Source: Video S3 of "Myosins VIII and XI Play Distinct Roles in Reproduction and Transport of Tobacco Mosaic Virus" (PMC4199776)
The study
The authors overexpress headless myosin tails (class VIII and class XI), which act as dominant negative inhibitors, in Nicotiana benthamiana leaves by agroinfiltration. They test what each myosin does in virus accumulation and movement, in the localization of viral proteins, and in the endoplasmic reticulum (ER).

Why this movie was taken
It is the control for the films of cells expressing myosin tails. Leaves of the transgenic line 16c, which stably expresses the ER marker GFP:HDEL (green), transiently express free RFP instead of a myosin tail; no RFP channel is displayed. Epidermal cells in excised leaf disks were imaged live by confocal microscopy. The age after infiltration is not given for the movie (the related still figure gives 1 or 2 days). Single panel, 20 frames; the printed clock runs from 0.00 to 46.72 s, so about 2.5 s per frame if evenly spaced. Scale bar 5 µm.

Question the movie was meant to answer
What do the structure and motion of the ER look like over time in cells expressing RFP without any myosin tail?

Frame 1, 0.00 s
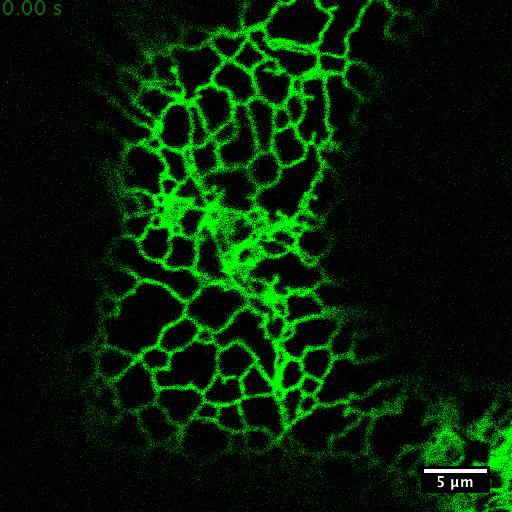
The cortical ER of a leaf epidermal cell fills this view, spread through the thin cytoplasm between the plasma membrane and the large vacuole. GFP:HDEL is retained in the ER lumen, so it outlines one continuous compartment of tubules, three-way junctions and flattened cisternae. In other work on plant cells, this network remodels constantly: tubules extend, slide, fuse and retract, cisternae interconvert with tubules, and ER streams along actin bundles, driven largely by myosin XI. Some junctions stay anchored near the plasma membrane. Here the cell should express free RFP and no myosin tail, so its own motors should be uninhibited, giving the baseline for judging the dominant negative tails.

At this moment the ER is an open, well-connected polygonal network, with meshes about 1 to 6 µm across and a few short blind-ended tubules that could be growing or retracting. Across the middle of the cell, lumen is concentrated in irregular patches pierced by small holes, probably perforated cisternae or tightly packed tubules. A denser strand running away from them may follow an actin bundle, though actin is unlabelled. The network blurs at its sides, probably where the curved cortex leaves the focal plane, so it need not end there. One frame cannot show motion; the next frames will test which parts move and which stay fixed.

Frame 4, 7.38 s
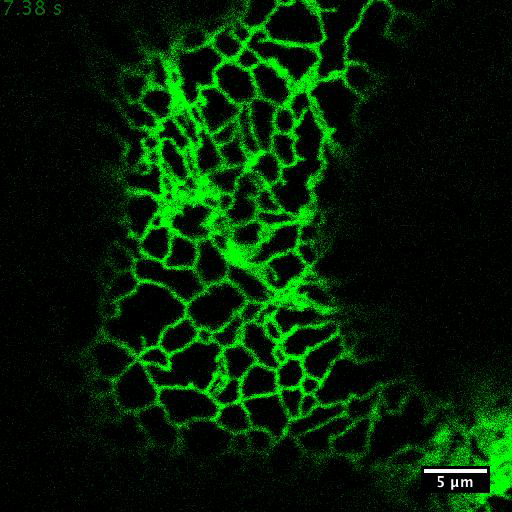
The cell is rebuilding its cortical ER within seconds, but only in certain zones. Across the middle, most lumen-rich patches change shape at every time point, too fast to follow any one of them; they probably combine flowing membrane with conversion between cisternae and tubules. The outermost patch, near the cell's edge, is an exception: its inner side reshapes, but its core stays put above the same pair of small meshes. Toward that side, near-parallel tubules gather into a dense bundle that was absent at the start, as expected if motors draw ER along shared actin tracks. New tubules also cross and subdivide a formerly open mesh beside the central patches.

The dense strand noted earlier thins into ordinary polygon edges within about 2.5 s, so any loading of ER onto a track there was brief.

Meanwhile, the large meshes on the other side of the patches keep most of their junctions throughout, so the cell is not simply drifting or refocusing. These junctions may be anchored near the plasma membrane. Even here one tubule tries a new path: a free tip reaches about 1.7 µm into the largest mesh by 4.92 s, then has pulled back to about 1 µm by 7.38 s. This mix of streaming and stability fits active myosin XI, but the movie does not test the motor directly.

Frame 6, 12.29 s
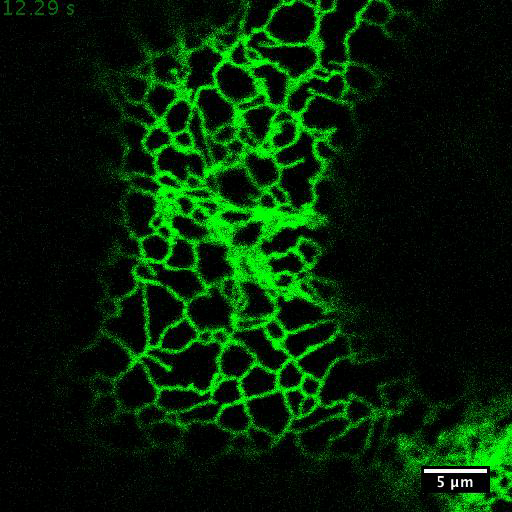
The cell adds a new edge to its quiet zone: the ER tubule that had pulled back regrows across the largest mesh and reaches the far side. It is a stub of about 1 µm at 7.38 s, about 3.3 µm long with a free tip 2.5 s later, and spans the roughly 5 µm gap by 12.29 s. The early rate, about 0.9 µm/s, is close to the 1–1.5 µm/s reported for plant ER tubules (PMC5216105). A motor pulling the tip along an unseen actin filament is likely, but that source notes that actin itself grows at a similar speed, so a tip riding a growing filament is also possible. The tubule has probably fused at the far wall, though contact alone would look similar.

Beside its base, a small closed mesh opens and leaves a blind-ended tubule nearly 3 µm long, so edges are lost here too. The blind tip sits where a corner of that mesh had been since the start, so this point may already be tethered. Most surrounding junctions hold, so anchoring does not prevent local rewiring.

The lateral bundle disperses within 2.5 s, leaving a few long tubules. In the central zone, one lumen-rich patch swells into a nearly solid sheet, then spreads and breaks up, while a neighbouring band becomes denser, consistent with ER membrane and lumen being redistributed.

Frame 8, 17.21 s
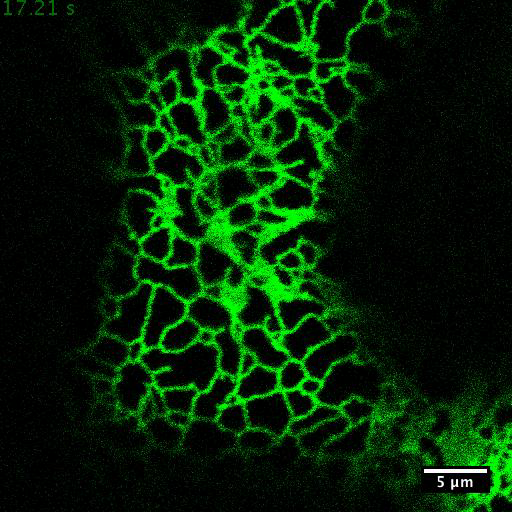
The cell now sends ER flow into the zone that had stayed quiet. By 14.75 s a straight, dense strand about 5 µm long runs from the central patches into the open meshes, continuing as a thin tubule. By 17.21 s its lumen is mostly gathered into a compact patch with a tapering tail, while the thin tubule remains. Motors probably pulled and bundled ER along an actin track, then released or slowed it. Another cluster of open meshes fills in as a perforated, lumen-rich patch, so active zones shift rather than staying central.

Around the strand, much of the polygonal network persists. The tubule that crossed the largest mesh stays attached at both ends for another 5 s, strengthening the case for fusion. Nearby, the blind tubule keeps its tip in place while its base slides nearly 2 µm along the mesh wall toward that tip, so the tubule shortens from almost 3 to about 1.5 µm. It is therefore being taken up from the base, not retracting at the free end. That tip may be anchored at the plasma membrane, so a blind end need not be the end that grows or shrinks.

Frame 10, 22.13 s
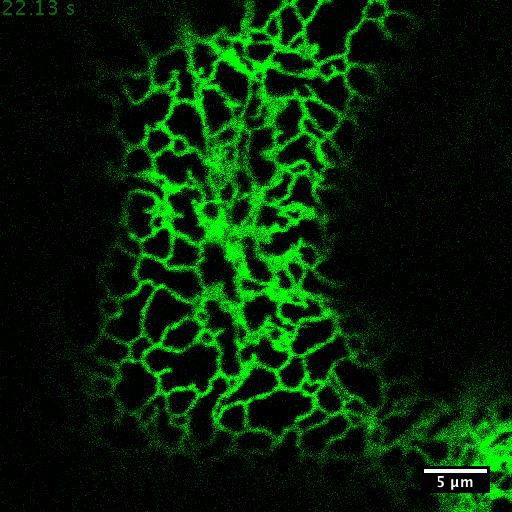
The cell has turned its main ER stream lengthwise. By 19.67 s, long near-parallel strands run from the upper perforated patch to the central one, cutting through what had been ordinary meshes; by 22.13 s they merge into a diffuse, lumen-rich band. Motors are probably hauling ER along a shared actin bundle, and the blur probably reflects membrane moving faster than the scan can resolve. The patch that had just filled in disperses within about 2.5 s.

Beside this stream, several straight tubules become kinked, and a short dense strand near the quiet zone turns into a tangled knot. Loss of pulling tension could explain this, though force is not measured.

The quiet zone also loses edges: one wall disappears and two meshes merge into one roughly 5 µm wide. Still, the newly fused tubule keeps both ends attached, now slightly bowed, and the blind tubule's tip stays put, supporting anchorage there.

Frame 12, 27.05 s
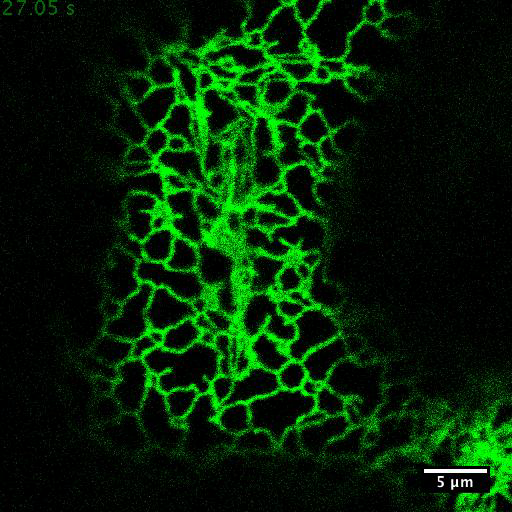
The cell extends its lengthwise ER stream through the central patch and toward the quiet zone. By 24.59 s, tubules fan into the patch from above, while a small perforated patch sits at the lower end; by 27.05 s, near-parallel strands and dense bands form an almost continuous path about 20 µm long. Several motors pulling on neighbouring actin filaments would explain this alignment, although the net flow direction cannot be read at this frame rate.

Beside it, a straight mesh wall breaks into kinked meshes, then a dense strand several micrometres long appears along nearly the same line. An actin track probably persists there while its ER load changes. Kinked tubules on the other side straighten by 24.59 s, consistent with renewed tension, and the tangled knot opens into ordinary tubules.

Not all lumen-rich ER moves. The patch near the cell's edge has kept its core in place since 0 s, although it has narrowed from about 3.5 µm to a star about 2 µm long; it is the best candidate here for an anchored cisterna. A second small star-shaped patch has formed beside the stream, on its other flank, and holds from 24.59 to 27.05 s, too short to call it anchored. In the quiet zone, the fused tubule and the blind tubule's tip also persist.

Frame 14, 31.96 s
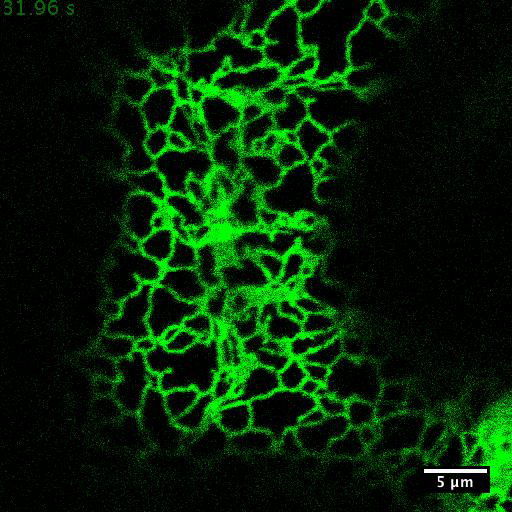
The cell adds an oblique branch to its ER stream, then breaks that branch into separate patches. By 29.51 s the central patch thickens and a dense, nearly solid band about 7 µm long runs obliquely from it toward the star-shaped patch beside the stream; by 31.96 s ordinary meshes occupy most of that gap, leaving lumen-rich patches near both ends. The lengthwise strands below the centre remain at both times, so the older path is not abandoned. Motors probably gathered ER briefly along a crossing actin track before the load was released or split, though the lumen marker cannot separate membrane transport from lumen redistribution.

Above the centre, on the side away from the quiet zone, the long strand entering the central patch tightens, then loosens into thin tubules while another dense patch forms near its far end. A straight strand beside the centre becomes a chain of small loops, consistent with lost tension.

The star-shaped patch beside the stream opens into elongated meshes, so any anchorage there did not preserve its shape; the edge patch on the opposite flank stays compact. Extra tubules now divide the small mesh between the stream and one end of the fused tubule, yet that tubule and the blind tubule's tip persist, strengthening the case for stable attachment there.

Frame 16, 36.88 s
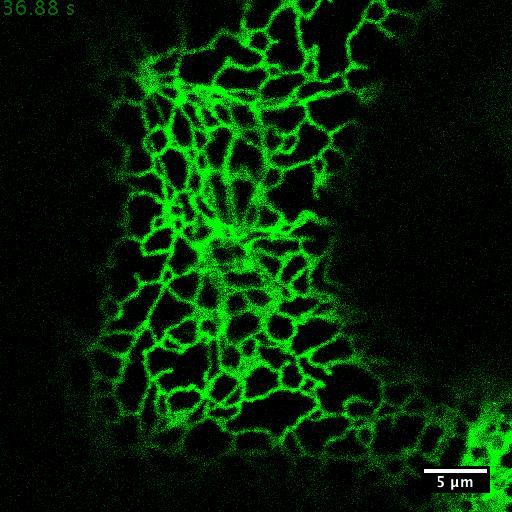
The cell is unpacking its central ER into a more open network while tubules keep converging there. By 34.42 s, a comb of tubules enters the centre and a dense strand leaves it lengthwise; by 36.88 s, the nearly solid patch has become perforated, with tubules about 4–5 µm long fanning from its rim. Actin tracks probably still meet there, so the site outlasts its ER load. The oblique band's far patch also opens into rounded meshes.

Above the centre, the dense patch at the far end of the old strand draws into a compact clump, then disperses within 2.5 s. Nearby crosswise tubules tighten into straight strands as lumen gathers near the cell's edge; motor pulling could explain this, though no lumen can be traced between the two patches.

In the quiet zone, the fused tubule loses its bow. By 36.88 s it and the mesh walls at its two ends line up as one straight path about 10 µm long, which suggests tension passing through its junctions; this is stronger evidence of fusion than contact alone. The blind tubule's tip persists beside it. Farther along, a dividing wall shifts or disappears, leaving a mesh about 7 µm wide.

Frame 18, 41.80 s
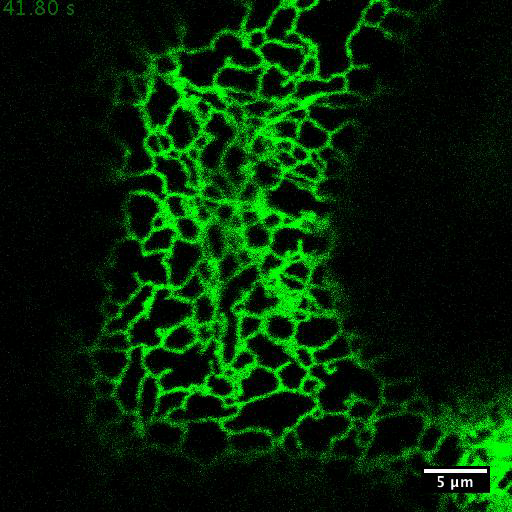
The cell takes apart its central convergence site and gathers ER elsewhere. By 39.34 s, the comb of tubules has given way to an irregular chain of dense patches, and by 41.80 s rounded meshes occupy much of the old centre. A separate flank patch becomes compact, while a straight strand about 7 µm long crosses above the old centre. The focus therefore looks less durable than I suggested; motors probably shift between actin tracks, although the lumen marker cannot show where any one membrane went. The star-shaped patch near the cell's edge stays in place through this.

Above the old centre, crosswise strands partly loosen, then a dense wedge forms with tubules fanning from it, while the lumen-rich patch at the cell's edge disperses. Beside this, a tubule tangle opens into small meshes, subdividing the network.

In the quiet zone, the 10 µm aligned path kinks and breaks, consistent with lost tension. By 41.80 s the fused tubule carries a dense swelling over 1 µm long, and one leg of its forked lower end is gone, so an edge that had lasted nearly 30 s is now being reworked. Strands nearby briefly bundle and reopen within 5 s. The 7 µm mesh keeps its outline and the blind tubule keeps its tip, yet a hooked blind tubule in the next mesh shrinks into a compact clump, so persistence there is selective.

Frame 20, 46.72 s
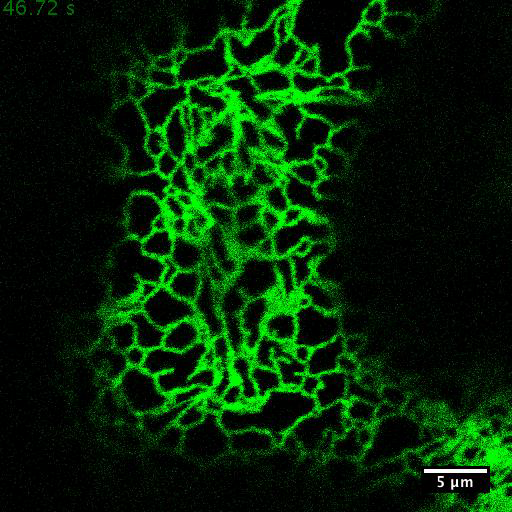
The cell builds a lengthwise ER stream between its centre and the former quiet zone. By 44.26 s, strands run from a dense central patch to the 7 µm mesh, and a second dense patch already sits at that mesh's near wall; by 46.72 s, the central patch is diffuse and lumen-rich ER thickens the wall further. Motors probably draw ER along actin there, although the lumen marker cannot prove transfer from the centre. The opposite wall and the mesh itself persist, so anchoring can hold beside active flow.

The rest of the quiet zone also joins in. The fused tubule thickens into a broad strand by 44.26 s, but by 46.72 s no tubule follows its old path and lumen-rich strands run to the cell's edge instead. The blind tubule's tip has still not moved, and the star-shaped patch near the cell's edge remains.

Above the centre, the dense wedge gives way to a focus about 3 µm away, with tubules fanning from it in both later frames. The crosswise strand beside it thickens into a bundle about 9 µm long, consistent with more ER loading onto a lasting track. One flank patch survives 5 s, while another comes and goes.

In this control cell, then, ER remodels throughout the 47 s without losing its network. The tail-expressing cells can be compared with this baseline, but one cell cannot show normal variation or identify the motor.

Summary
The cortical ER of this leaf epidermal cell is a connected network of tubules, junctions and lumen-rich patches, reported by GFP:HDEL. From 0 to 12 s, most patches across the middle reshape between time points while many surrounding meshes hold. One tubule extends into the largest mesh, pulls back, then crosses it by 12.29 s at about 0.9 µm/s early on. Activity then spreads: a dense strand enters the quiet zone (14.75–17.21 s), and a lengthwise stream builds into a path about 20 µm long (27.05 s). A band branches off obliquely at 29.51 s and breaks into patches by 31.96 s. Tubules converge on the centre at 34–37 s, and this site opens into meshes by 41.80 s. By 46.72 s ER streams through the former quiet zone, and the tubule fused there no longer follows its old path.

In other plant cells, myosin XI drives such motion along actin, while persistent ER structures may be anchor sites at the plasma membrane (PMC4033215). That combination probably explains this cell's streaming beside persistent junctions, but neither motors, actin nor anchors are labelled.

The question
In this control cell, the ER is an open polygonal network with changing lumen-rich patches and transient aligned strands. Tubules extend, retract, kink, straighten and appear to fuse; meshes split and merge; many patches gather and disperse within 2.5–5 s. The network stays continuous throughout. The frames at 0.00 and 12.29 s show local rewiring beside stable meshes; those at 27.05, 36.88 and 46.72 s show streams being reorganized.

The companion films give this meaning. After about 5 s, the ER pattern here correlates with itself at only 0.57, and after about 30 s at 0.35. The film with myosin XI-F tails is similar (0.62 and 0.39), whereas the networks with XI-K tails (0.92 and 0.84) and XI-2 tails (0.97 and 0.95) barely change over the same times. Still, each condition is one field, frame intervals differ, and this film has no RFP channel to confirm expression. Fast flow is undersampled at 2.5 s per frame, so its direction cannot be read.

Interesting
1. *Some points never move.* The blind tubule's tip stays within about 0.25 µm from 12.29 to 46.72 s, and it sits on a mesh corner present from the start; the tubule shortens because its base slides toward the tip. A star-shaped patch near the cell's edge also keeps its place for all 47 s. Both may be ER–plasma membrane contacts. Confidence: high for persistence, low for mechanism. Test: co-image NET3C or VAP27, then deplete them.

2. *Flow sites move within seconds, while some lines are reused.* Lengthwise streaming rises, breaks up and returns elsewhere, and a crosswise strand thickens between 36.88 and 46.72 s. ER loading may change faster than the actin tracks. Confidence: moderate for the pattern, low for the cause. Test: faster two-colour imaging with a low-expression actin reporter, plus latrunculin; photoactivated ER protein would reveal flow direction.

3. *Tubules alternate between kinked and straight.* The fused tubule and its neighbouring walls line up over 10 µm at 36.88 s, then kink within 2.5 s. Pulling tension may rise and fall locally; out-of-plane bending is an alternative. Confidence: low. Test: measure recoil after laser cutting, with and without myosin XI tails, using fast z-stacks.

